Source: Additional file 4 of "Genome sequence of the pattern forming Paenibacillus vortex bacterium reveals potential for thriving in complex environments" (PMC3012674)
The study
The authors sequence the genome of P. vortex strain V453, a Gram-positive, spore-forming soil bacterium that forms patterned colonies, and compare it with other bacterial genomes. Movies of living colonies accompany the genome work as background on the organism's social motility. Swarming here means a flagellum-driven, social form of movement over a surface.

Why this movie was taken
It is part of the basic description of swarming. It shows a single branch of a swarming culture on Mueller-Hinton (MH) agar, 1.5% w/v. It is one grey-scale light microscopy view, with no fluorescent marker and no panels. No mutant is mentioned, and the caption mentions no added material or treatment. Magnification is given as 400×, and playback as 4 times the actual speed. There is no printed clock or scale bar; the frame interval and total real duration are not stated.

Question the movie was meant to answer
How does a single branch of a swarming culture behave on an agar surface over time?

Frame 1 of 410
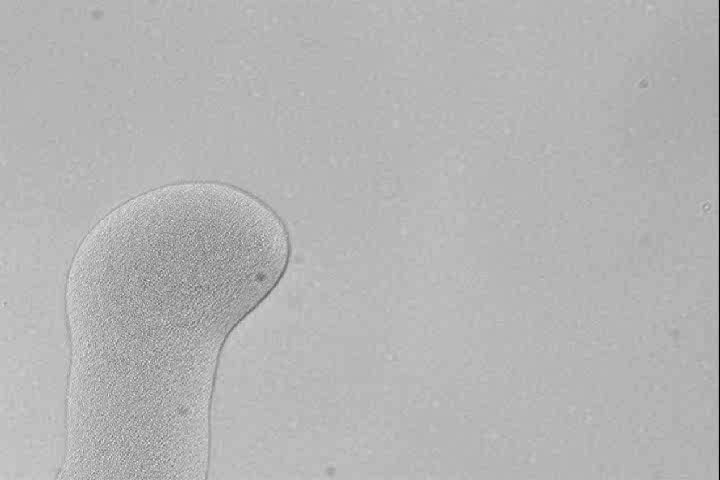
The branch is a crowd of *Paenibacillus vortex* cells enclosed in a thin film of fluid that they maintain on the agar. In swarming bacteria generally, flagellated rods draw water from the gel and secrete wetting agents and polymers. Their collective swimming stirs this fluid and pushes on its edge, which surface tension and the dry agar hold in place. A lone cell on 1.5% agar, which is firm for swarming, would probably be stranded, so advance should depend on many cells pushing the boundary together. The movie asks how one such branch moves, turns or reshapes itself over time, at only four times real speed, fast enough that flow and motility rather than growth should account for most changes.

At the start, the branch has a broad, rounded head on a narrower stalk that runs back out of view, presumably toward the colony. Tightly packed cells give the interior its fine grain, and no cells are evident on the agar outside, so the smooth, sharp rim is confining the population. The head bulges to one side of the stalk, which suggests that the branch is already turning that way, though a single frame cannot show direction or speed. The paler margin of the head may be a thinner or less crowded layer.

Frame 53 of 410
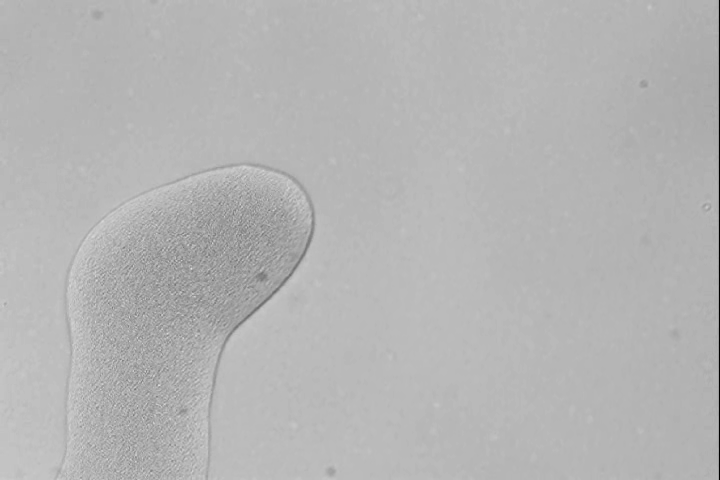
The branch is extending because cells stream into its head faster than they leave, and the rim yields on the side toward which the head already bulged. The frontward streams run along both flanks of the stalk at two to three times the speed of the front, while cells in the core drift back toward the colony. Comparable streams, whirlpools and reflux were described in *P. vortex* swarms on firm agar (PMC2268691).

The inner stream rounds the bend and runs into the bulge. The outer stream curls under the shoulder and partly returns down the core, so the head holds a slow swirl. Net frontward flow through the stalk is within about a fifth of the rate at which the head gains area, so arriving cells and fluid can account for the growth without division or thinning.

The tip moves mostly sideways at first, then the top rises faster and the heading becomes diagonal, matching the average direction of cells behind the cap. The stalk edges, inner bend and shoulder hardly move, probably held by surface tension, a drier rim or deposited polymer. No cells are seen outside.

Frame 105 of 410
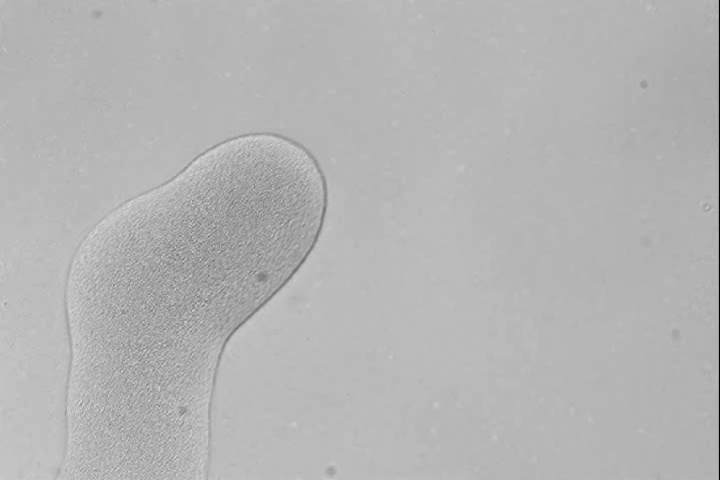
The swarm is concentrating its advance into a narrower lobe and steering it back toward the stalk's original direction, and the stream behind the cap turns the same way. The inner stream now feeds most of the lobe, running along the inner rim to the tip, while much of the outer stream curls round beneath the old shoulder and returns down the core. A rotating cell group therefore sits in the head, attached to the branch rather than detached from it.

The tip moves by roughly a fifth of the stalk's width, more than twice as far forward as sideways. The agreement between cell flow and heading does not show which leads: cells may redirect their push, or the fluid edge may give way more easily there and draw the flow. No obstacle is visible.

The outer flank between lobe and shoulder becomes a concave neck, because the tip moves out while the shoulder and inner bend stay put. This strengthens the idea that older rim is held in place, so the outline records past turns. The stalk keeps its width, and its net frontward flow matches the area gained.

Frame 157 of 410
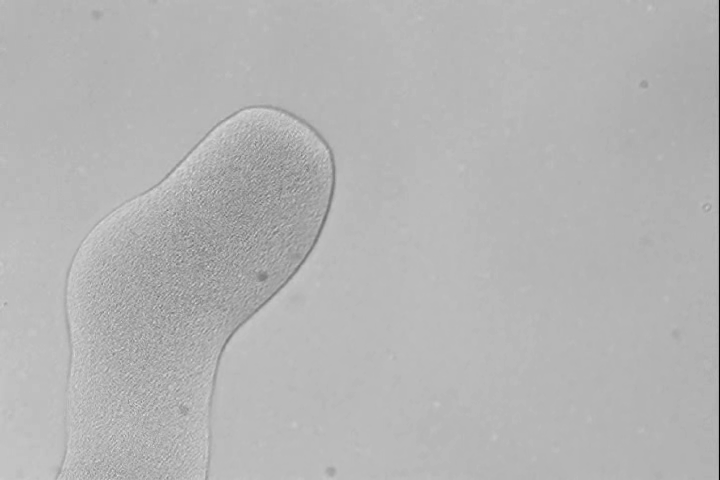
The swarm has brought its lobe almost parallel to the stalk, driven by a stream along the inner rim that runs straight to the front. The front moves forward by about a fifth of the stalk's width, several times its sideways gain. Its pace is fairly even, though the branch gains area about a quarter more slowly than before and net frontward flow through the stalk falls in step. Supply from behind therefore probably limits the advance, or a stiffer rim holds both back.

Beneath the old shoulder the outer stream still turns over and returns down the core. At the front, part of the inner stream now crosses the lobe and also turns back, starting a second swirl of opposite sense. Cells thus recirculate while the branch advances, and only the excess of frontward over returning flow lengthens it.

The cap becomes blunter, with a slight corner on the inner side, probably because neighbouring stretches of fluid edge yield at different rates. The outer flank just behind the tip still moves outward, whereas the old shoulder and stalk stay put, consistent with the rim becoming held as it ages.

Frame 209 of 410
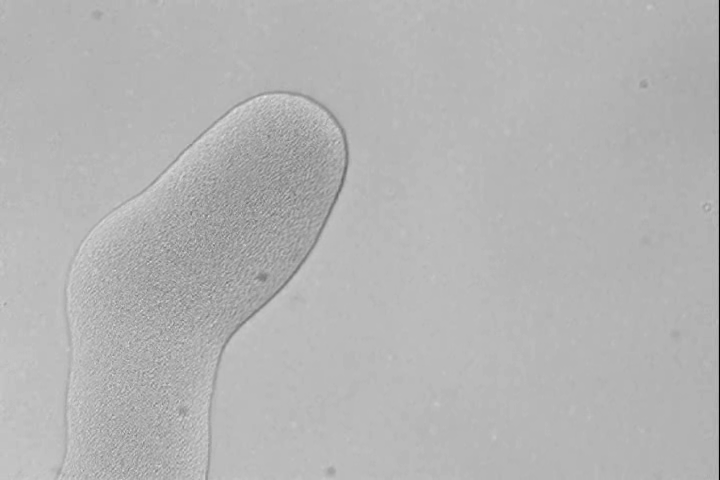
The swarm is still pushing its lobe outward, but its heading has swung back to a diagonal: the front gains about as much ground sideways as forward. The turn toward the stalk's direction was therefore temporary. This is a slower stretch, with the front moving about a third more slowly than in the previous interval.

Cells inside have not slowed with it. The flank streams keep their speed, while returning flow fills more of the head, over a quarter of it. Two opposite swirls now lie along the branch, one beneath the old shoulder and one on the inner side of the lobe, with backflow running down the core between them. More of the cells' motion is probably recirculating and less is adding length.

The corner on the cap smooths into a rounder front as neighbouring rim catches up, as surface tension would favour. The outer flank behind the tip moves out, making the concave neck shallower, so younger rim there can still yield. The old shoulder and inner bend stay essentially fixed. Wandering around a general heading fits this branch better than one smooth turn.

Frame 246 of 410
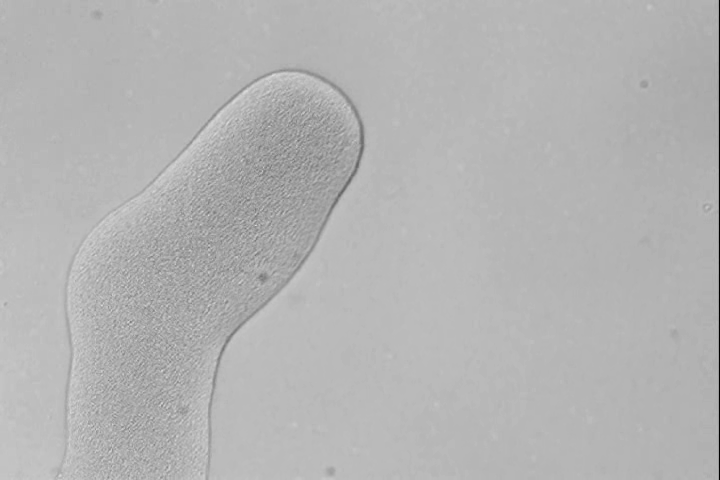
The swarm speeds up, its front moving nearly twice as fast as in the previous interval, on a diagonal that gains somewhat more ground forward than sideways. Net frontward flow through the stalk rises too and again matches the area gained. Part of the rise comes from the stalk's core, where the cells that were drifting back or standing still now mostly move frontward.

In the lobe, cells race frontward along both flanks and meet behind the cap, while a strong return stream still runs down the core toward the bend between two swirls. The outer stream now reaches further along the outer flank toward the tip, so the cap is fed from both sides.

The yielding rim is confined mainly to the rounded cap. The older outer flank has almost stopped, as have the shoulder and bend, although cells stream past them, so a rim that holds does not mean cells there are still. The inner flank gains a shallow concave waist because the cap pushes outward while the edge behind it lags. Surface tension, drying or polymer could hold these sides.

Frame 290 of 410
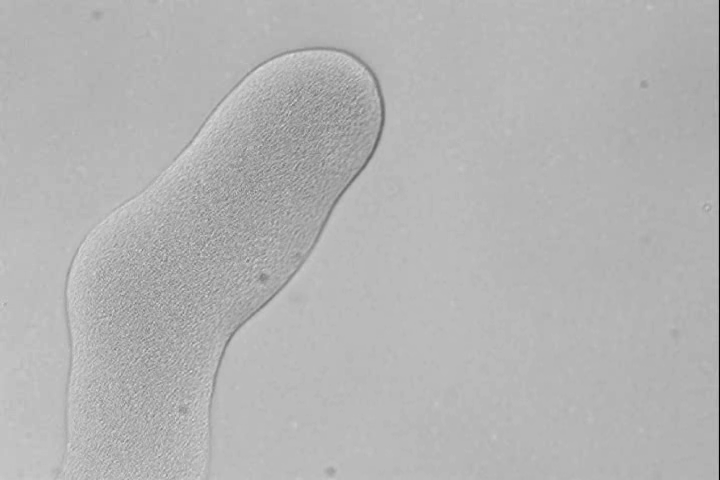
The swarm keeps driving its lobe outward on a diagonal while its internal circulation becomes more one-way. Almost all cells in the stalk now move frontward, including the core, and returning flow shrinks to a narrower strip down the middle of the lobe and the bend. The swirl beneath the old shoulder weakens. Net supply and area gain stay high and closely matched, so less recirculation goes with a sustained advance.

The front gains about equal ground forward and sideways, roughly a fifth of the stalk's width in all. The outer and inner streams converge behind the cap on the same diagonal, and the heading drifts slightly further from the stalk's direction.

The cap changes from a smooth dome to a flatter front with a blunt shoulder on its leading side. This resembles the earlier corner that later smoothed out, so neighbouring parts of the rim probably take turns yielding as local cell pressure or wetting varies. Just behind the cap the outer flank swells slightly, so this younger rim is not yet fully held. The older bends and stalk stay fixed while cells stream along them.

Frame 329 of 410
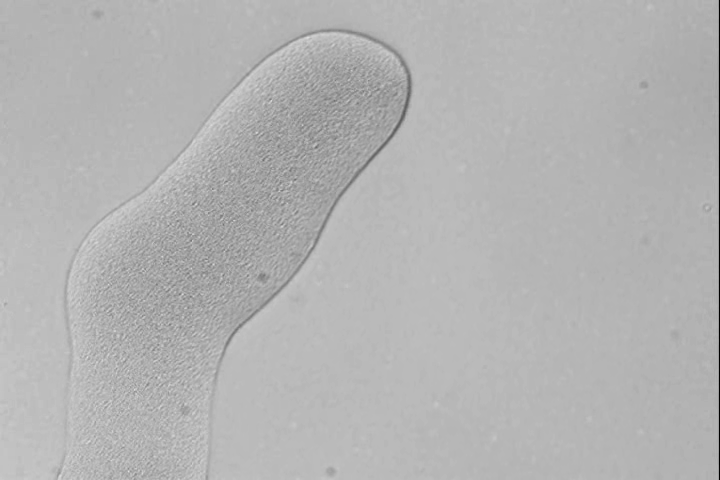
The swarm veers further from the stalk's direction as the outer stream sweeps across the top of the cap toward its leading side. Cells at the front now travel mostly sideways there, and the tip gains roughly a fifth of the stalk's width sideways and somewhat less forward. Earlier the inner stream fed the lobe almost alone; the shift toward the outer stream may help swing the heading, although flow could equally be following rim that gives way more easily.

The swirl beneath the old shoulder is no longer evident: cells there move frontward round the bend. Returning flow is left as a narrow strip down the lobe's core, with a trace low in the stalk.

The blunt shoulder on the leading side persists and travels outward, giving the cap a lopsided front. That stretch of rim, which the sweeping stream meets, is probably yielding faster than surface tension can round it. The inner waist stays put while the flank ahead of it lengthens and straightens, and the outer flank barely moves, again consistent with an ageing, held rim. The stalk keeps its width while supplying the growth.

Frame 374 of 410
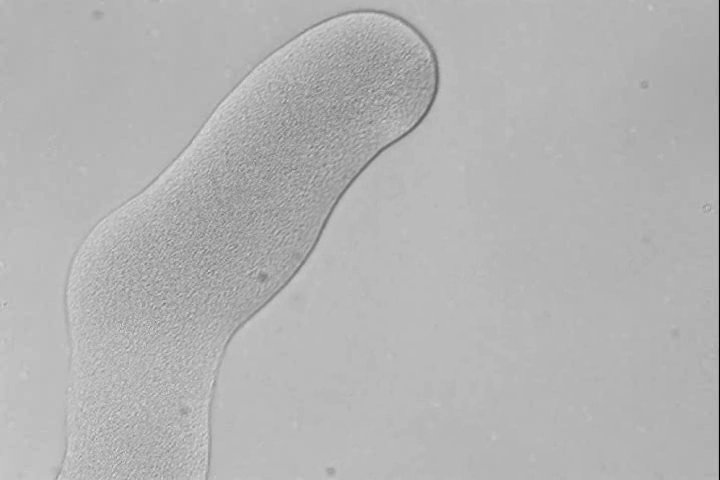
The swarm keeps pushing its cap diagonally at an even pace, gaining about a fifth of the stalk's width sideways and somewhat less forward. Streams along both flanks now bend together toward the leading side, and the return stream down the core is thin and slow. The blunt shoulder, which I had thought was outrunning surface tension, blends into a rounder front as neighbouring rim catches up.

The inner stream pushes the cap's inner side outward, while the flank just behind it stays put. The junction sharpens gradually into a second concave notch ahead of the older inner waist. This repeated bend supports the idea that the rim soon becomes held and records local changes in pushing.

In the second half of the interval a paler patch with streaky grain appears inside the bulge beside the notch and brightens gradually. Cells stream frontward through it, so it is not a pocket of empty fluid. The layer may be thinner or less crowded there, or the rods may have changed alignment; a change in film curvature could look similar. Net flow through the stalk still accounts for most of the area gained.

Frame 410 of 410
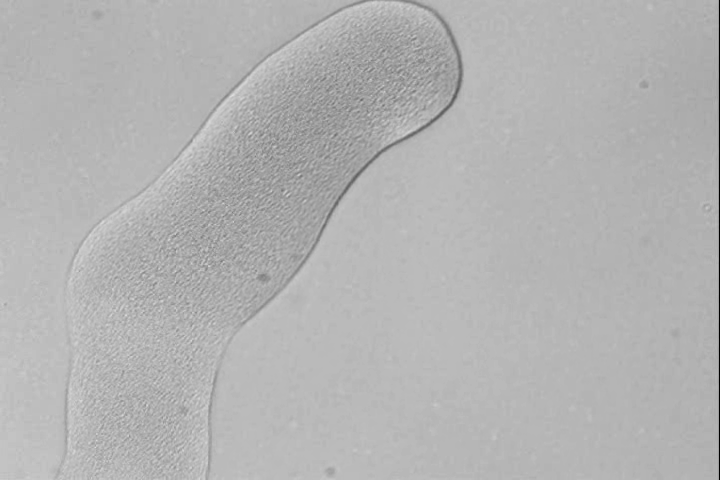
The swarm is turning further away from the stalk's direction as both flank streams bend round and press on the leading and inner sides of the cap. The front gains about a sixth of the stalk's width sideways at an even pace, and less than half as much forward, though its top now reaches the edge of view. Cells behind the cap move at the same steep angle. Only a thin, slow strip of returning flow remains in the core.

A blunt corner returns on the inner side, so neighbouring rim is again yielding unequally. The notch stays put while the flank ahead of it lengthens. The pale, streaky patch brightens further and stretches into a band along the new flank, with cells still streaming frontward through it. A thinner or less crowded layer, rods aligned along the edge, or film curvature could explain it.

Over the movie, one enclosed group advanced without stopping, wandered in heading and left older bends nearly fixed. Cells ran frontward along the flanks and partly back through the core, with the excess feeding the front. That fits collective supply and pushing against a rim that becomes held with age.

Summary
The branch is a dense crowd of *P. vortex* cells enclosed with fluid behind a sharp rim. Cells stream frontward along both flanks of the stalk and lobe at two to three times the speed of the front, and some return through the core, forming swirls. The excess of frontward flow feeds the head. In swarms generally, surface tension, drying or deposited polymer resist at the edge; here the rim yields mainly around the cap, and older flanks stay almost fixed although cells stream past them.

The frame interval is unknown, so times are frame numbers. The broad head first extends sideways, then diagonally (1–53). It forms a narrower lobe that steers back toward the stalk's direction (53–157), then returns to a diagonal (157–290). It veers further from the stalk (290–410), adding an inner notch by 374. The front gains a little over one stalk width both forward and sideways, without halt or retreat, but its pace varies about twofold. It is slowest at 157–209, when two opposite swirls are clearest and backflow is most extensive. It is faster from 209, as backflow later shrinks to a thin core strip.

Net flow through the stalk matches the area gained to within about a fifth throughout. Individual cells are not followed, and the flow is that of the visible layer.

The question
The movie answers much of this. A single swarming branch advances as one enclosed group, led by a rounded cap and supplied by streams from behind, with no cells seen outside its rim. It wanders in heading, and its older outline keeps the bends. The average direction of cells behind the cap follows each turn. Frames 1–53 and 157–246 show the streams and swirls best, 105–157 the return toward the stalk's direction, and 290–410 the outer stream sweeping across the cap in the last turns.

The movie does not show what steers it: flow may push the rim, or follow rim that gives way more easily. It does not separate swimming from fluid carrying cells, and there is no comparison with non-motile cells. Real speed cannot be given without a frame interval and scale, and one branch cannot show what is typical.

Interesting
1. Cells recirculate inside the advancing branch, frontward along the rims and back through the core, and the front is slowest when backflow is widest. Reflux and whirlpools are known in *P. vortex* (PMC2268691). I am confident of the pattern; that recirculation limits advance is a guess. Track labelled cells and fluid beads in many branches and compare net flow with front speed.

2. Older bends and notches remain nearly fixed while the cap moves, so the rim seems to become held with age. I am confident of the pattern, not of whether polymer, drying or surface tension causes it. On softer agar in another movie of this study, the rim turned ragged and a branch spread into an area treated with swarm extract, so the surface ahead can change how the rim yields. Wet an old flank, or add extract to it, and see whether it yields.

3. A pale, streaky band appears inside the inner bulge from about frame 351 and brightens steadily to 410. Cells stream through it, so it is not empty fluid. It could be a thinner or less crowded layer, or rods aligned along the edge; film curvature could mimic either. Confidence is low. Fluorescent cells and film-thickness measurements would separate these.

